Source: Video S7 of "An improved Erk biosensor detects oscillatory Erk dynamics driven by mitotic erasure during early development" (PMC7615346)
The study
The authors modify a kinase translocation reporter for ERK (modERK-KTR), test it in mouse fibroblasts, zebrafish and Drosophila, and use it to follow ERK signalling in living embryos.

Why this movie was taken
To look at ERK reporter behaviour around cell cycle 13 in the Drosophila blastoderm embryo, where Torso receptor signalling activates ERK at both poles. The line is most likely the maternal nanos-promoter modERK-KTR-Clover-T2A-H2Av-mCherry; the file has no descriptive caption. Three panels: merge (KTR green, histone magenta), KTR alone, and histone alone (labelled H2B, although the fly line described carries H2Av-mCherry). The KTR is mainly nuclear when ERK activity is low and mainly cytoplasmic when it is high; the histone marks nuclei/chromatin. One end of the embryo is shown; which pole is not stated. The clock runs 0 to 16 min over 17 frames, so about 1 min apart (the methods give 3 min for fly imaging). Confocal, 20x objective, 25°C; no scale bar.

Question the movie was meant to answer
Does the reporter's distribution between nucleus and cytoplasm change with the nuclear cycle in the fly embryo, and if so, when and where?

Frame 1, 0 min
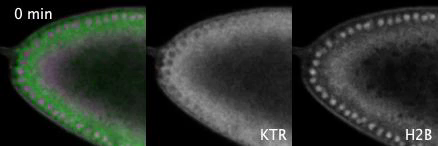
This is a fly embryo in the syncytial blastoderm stage: nuclei share one cytoplasm, lie in a single layer beneath the surface, and surround a yolky core. They divide almost synchronously, alternating brief S phases with mitoses. At the poles, locally activated Torso drives Ras, Raf, MEK and then ERK. Active ERK phosphorylates the KTR and favours its export, so nuclei with high activity should exclude it. The test is whether this readout follows Torso signalling alone or also the nuclear cycle, since mitosis partly dismantles the fly nuclear envelope and other kinases, such as Cdk1, might act on the sensor.

The nuclei now appear to be in interphase, with histone in compact, rounded, well-spaced bodies rather than plates or paired daughters. Around the tip they exclude KTR and appear as dark holes in bright cytoplasm, consistent with high ERK activity. Along the flanks the holes fade, so KTR is more evenly shared between nucleus and cytoplasm, as expected if Torso signalling declines away from the pole. This is probably the anterior end: no pole cells are visible, and the small projection at the tip resembles the micropyle. The diffuse deeper histone signal may be maternal H2Av stored on lipid droplets, or yolk autofluorescence.

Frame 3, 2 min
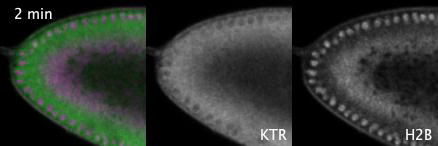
KTR export sweeps away from the pole, and re-entry follows close behind it. At 1 min, nuclei around the tip exclude KTR more sharply and the exclusion reaches further along the flanks. By 2 min, flank nuclei that had been barely visible stand out as dark holes, holding about a fifth less KTR than the cytoplasm below. On the upper flank just beside the tip, nuclei have meanwhile refilled to nearly the cytoplasmic level, whereas those at the tip and on the lower flank are still dark.

A fixed Torso gradient would not travel like this, so a second, moving change is laid over the polar pattern. It is probably the approach of mitosis, which in fly blastoderms sweeps in from both poles (PMC3616919). The refilled nuclei still carry rounded chromatin no brighter than before, so KTR returns before condensation is visible. Either the envelope has begun to leak, or export has dropped, for example because ERK is switched off. Cdk1 might drive the earlier export, but an ERK-KTR variant with reduced crosstalk from a CDK1-inhibitor-sensitive pathway has been described (PMC11871455), so this improved sensor may be less open to it; a brief ERK pulse is not excluded.

The deep histone-channel band also broadens inward, possibly through cytoplasmic flow accompanying the wave.

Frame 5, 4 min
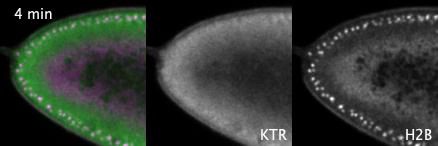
The nuclei condense and separate their chromosomes, which confirms that the earlier KTR sweep was the approach to mitosis. At 3 min the histone bodies around the tip and flanks have become bright, compact bars, likely prometaphase or metaphase. By 4 min many have been replaced by smaller, closely spaced, often paired masses, as expected for anaphase or telophase daughters. Compact, unsplit bodies remain farther along the upper flank, so division still lags away from the pole.

KTR does more than refill the nuclei: at 3 min it is roughly 10-30% brighter around the chromosomes than in nearby cytoplasm along both flanks. The farthest upper-flank nuclei are still round and only even with the cytoplasm, and a few bright spots appear there at 4 min as most others even out. Each nucleus thus seems to pass from dark to even to bright, then to even again at anaphase. Passive leakage through an opened envelope can equalise KTR but not concentrate it, so import probably outpaces export for a moment, or the spindle region retains KTR. A fall in ERK activity would favour the first; fly spindles, whose matrix gathers Ran and free tubulin (PMC6261614), make the second possible. In the study's zebrafish movie, KTR fills a nucleus before its chromatin condenses, which fits import while the envelope still holds.

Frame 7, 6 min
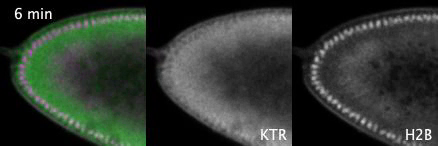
The new daughter nuclei reform and enter the next interphase, and those around the tip begin excluding KTR again. By 5 min the scattered, paired chromatin masses have become a closely spaced row of larger bodies, while the far lower flank lags. Their spacing is about 0.7 of that before division, as expected when a single layer of nuclei doubles. By 6 min most look broader and taller, as expected when chromatin decondenses and nuclei import proteins and swell.

At 5 min KTR still overlaps most chromatin. At 6 min nuclei around the tip and adjoining flanks contain less KTR than the cytoplasm, appearing as faint dark streaks, whereas more distant flank nuclei still overlap it. Resumed export therefore starts at the pole, probably once envelopes are sealed. Polar Torso–ERK signalling could explain this, but so could polar nuclei leaving mitosis earlier; whether the flanks catch up will help separate these.

The deep histone-channel band loses its edge at 5 min, leaving a nearly even haze, and starts to re-form at 6 min while KTR-rich cytoplasm extends inward. Mitosis-linked cytoplasmic flow probably mixes the two zones.

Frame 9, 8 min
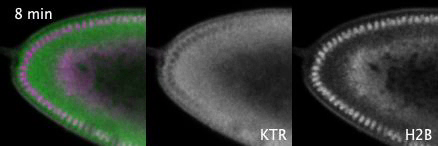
The daughter nuclei settle into interphase, and those around the pole export KTR in earnest. The faint dark streaks of 6 min become distinct holes around the tip and the adjoining upper flank, each matching a histone-positive nucleus. This confirms that the envelopes there are sealed enough to maintain a KTR difference.

Farther along both flanks, nuclei are already orderly and swollen, yet hold about as much KTR as the cytoplasm. KTR-bright patches on the lower flank fade closer to the pole and persist only farther away, where division was latest. A mitotic delay of a minute or two explains those patches, but less easily the flat flanks, so a polar Torso–ERK contribution gains support. Slower flank recovery remains possible.

The deep histone-channel band brightens and sharpens again at the border between KTR-rich cytoplasm and yolk. Its earlier dimming was thus reversible, probably because cytoplasm and stored material are redistributed by cell-cycle-linked flow.

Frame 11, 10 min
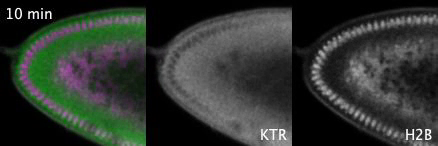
Nuclear export of KTR deepens and spreads away from the pole along the flanks. Nuclei beside the tip darken further, from about three quarters to two thirds of the surrounding KTR level. On the upper flank, nuclei that still shared KTR with the cytoplasm at 8 min now form a row of fainter streaks reaching well beyond the tip. On the lower flank the row is weaker beyond the region next to the tip, and the most distant nuclei there show little exclusion.

The flanks are thus partly catching up, which weakens my earlier argument that their flat KTR favoured Torso–ERK: some of that difference was recovery time. Exclusion nonetheless remains strongest around the tip, so a graded ERK contribution on top of cell-cycle timing is still plausible. The histone-marked nuclei stay in an orderly single layer with no sign of condensation, so this is probably interphase export rather than a new mitotic entry.

The deep histone-channel material turns coarser and mottled as it spreads into the yolk, probably carried by continuing flow around yolk granules.

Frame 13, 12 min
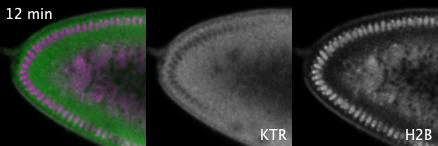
The nuclei remain in interphase, and KTR export deepens where it had already begun. Beside the tip and along the adjoining upper flank, nuclei now hold over a third less KTR than the cytoplasm around them. On the lower flank, exclusion clearly strengthens next to the tip and spreads outward. The most distant upper-flank nuclei still hold nearly as much KTR as the cytoplasm, although their histone signal shows them well formed.

The flank catch-up therefore continues but is incomplete, leaving a graded pattern several minutes after envelopes probably resealed. This modestly restores support for polar Torso–ERK signalling, but slow recovery is not excluded. The slow, graded change contrasts with the abrupt sweep before mitosis, so the two exports probably have partly different drivers; chromatin shows no condensation to suggest another mitosis yet.

The deep histone-channel material retreats from the tip and gathers into clumps farther inward. If it is H2Av stored on lipid droplets, this fits the known shift of droplets away from the surface toward the yolk early in cycle 14 (PMC6089599).

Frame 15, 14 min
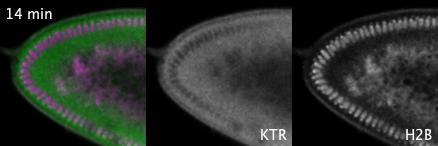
The nuclei remain in interphase and grow taller, and their KTR holes lengthen with them. Beside the tip and on the adjoining upper flank, depletion has levelled off at over a third. It still deepens farther along the upper flank and among the most distant lower-flank nuclei in view, while the lower row nearer the tip is distinct but slightly shallower than the upper one. The most distant upper-flank nuclei are only weakly depleted. The graded pattern has thus outlasted the short mitotic delay, which favours graded polar ERK activity over recovery time alone, although slower export in flank nuclei still contributes.

Several nuclei now carry a bright histone spot near their outer, apical end. Fly blastoderm nuclei keep pericentromeric heterochromatin apically, so these are probably chromocentres coming into view; early condensation is less likely, since the nuclei stay long and KTR shows no new sweep.

The deep histone-channel clumps rearrange, one reappearing closer to the tip, so the inward shift is not smooth; local stirring or movement through the optical plane is probably superimposed on it.

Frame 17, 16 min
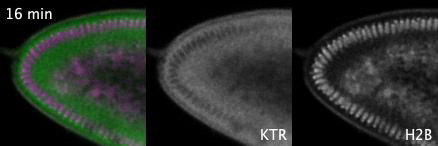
The nuclei stay in interphase. KTR depletion holds steady near the pole and still spreads slowly at its far edge, where upper-flank holes resolve into sharper streaks and the lower-flank row becomes a little clearer. The most distant upper-flank nuclei hold only about 15% less KTR than their surroundings, against over a third less beside the tip. The gradient is therefore persistent but not yet at steady state at its edge, which fits polar Torso–ERK activity combined with slow recovery from mitosis.

The nuclei remain tall and closely packed, with apical histone spots but no condensation, supporting chromocentres over mitotic entry. This elongation is typical of early cycle 14, so the division was probably mitosis 13. In the study's whole-embryo movie, nuclei elongate this way only after the last division shown.

KTR distribution thus does change with the nuclear cycle: a brief export wave reaches even the flanks before mitosis, KTR re-enters and is briefly concentrated as chromosomes condense, and graded export returns afterwards. The last pattern most plausibly reads polar ERK; the re-entry could mark a loss of ERK activity. Cdk1 remains an untested explanation for the export wave; blocking ERK and Cdk1 separately would distinguish them.

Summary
This syncytial fly embryo divides its surface nuclei in a wave starting near one pole, probably the anterior. KTR location reflects the balance of nuclear import and export while envelopes are sealed, with active ERK expected to favour export. At 0 min, interphase-like nuclei around the tip already exclude KTR, while flank nuclei do so weakly. By 1–2 min exclusion sweeps to the flanks, and nuclei on one flank beside the tip refill while their chromatin is still rounded. At 3 min chromatin condenses and KTR becomes 10–30% brighter around the chromosomes than nearby; by 4 min daughters form and KTR largely evens out. Daughters reform at 5–6 min, and export resumes first around the tip. Clear holes appear there by 8 min, deepen to over a third depletion by about 12 min and then level off, while weaker depletion keeps spreading along the flanks through 16 min. The nuclei elongate meanwhile, which fits early cycle 14 after mitosis 13. Torso–ERK signalling plausibly sustains the lasting polar pattern; the causes of the premitotic export and re-entry are not tested.

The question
Yes: KTR distribution changes with the nuclear cycle, at the pole and along the flanks. Nuclei lose KTR just before mitosis in a sweep reaching the flanks (1–2 min), regain and briefly concentrate it as chromosomes condense (2–3 min), hold it about evenly through anaphase (4–5 min), and resume export from 6 min, strongest near the pole (8–16 min). The movie answers when and where clearly for one division in one embryo. It answers why only partly. The 0 min polar exclusion is probably largely polar ERK, because the study's whole-embryo movie shows it at the poles during the preceding interphase too, and again long after the last division while mid-embryo nuclei keep more KTR. That movie also shows mid-embryo nuclei losing some KTR late in interphase, so recovery time and cell-cycle effects add to the ERK pattern. The re-entry could reflect ERK activity being switched off, import overtaking export, or retention in the spindle region. Once the envelope is open, KTR cannot be read as ERK activity.

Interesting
KTR rose above the cytoplasmic level around condensing chromosomes, which leakage alone cannot do. In the study's zebrafish movie, KTR fills the nucleus while chromatin is still uncondensed, so ERK activity may be lost just before the envelope opens; a spindle matrix that gathers proteins (PMC6261614) is the rival. Confidence in the enrichment is good, in its cause low to moderate; imaging every few seconds with an envelope-permeability dye, inert Clover and a phosphosite-mutant KTR would separate these.

The export sweep before mitosis reaches nuclei far from the pole. Cdk1 is a candidate, although an ERK-KTR variant with reduced crosstalk from a CDK1-inhibitor-sensitive pathway is reported (PMC11871455). Confidence is low; the same imaging with MEK or Cdk1 inhibited, and in embryos lacking Torso signalling, would test it.

The two flanks differ modestly: from 12 to 16 min the row beside the tip is somewhat more depleted on the upper flank, while the extents are similar by the end. Signalling could differ dorsoventrally, but section tilt or later division could explain it. Confidence is low; three-dimensional imaging of oriented embryos, aligned by each nucleus's anaphase, would test it.

The deep histone-channel material loses its edge at 5 min, sharpens again, then clumps inward. Cell-cycle-linked flow may move H2Av, known to bind lipid droplets through Jabba, and droplets are known to shift inward early in cycle 14 (PMC6089599). I am fairly sure it rearranges, but not what it is; droplet dye, unlabelled embryos and *Jabba* mutants would test identity.

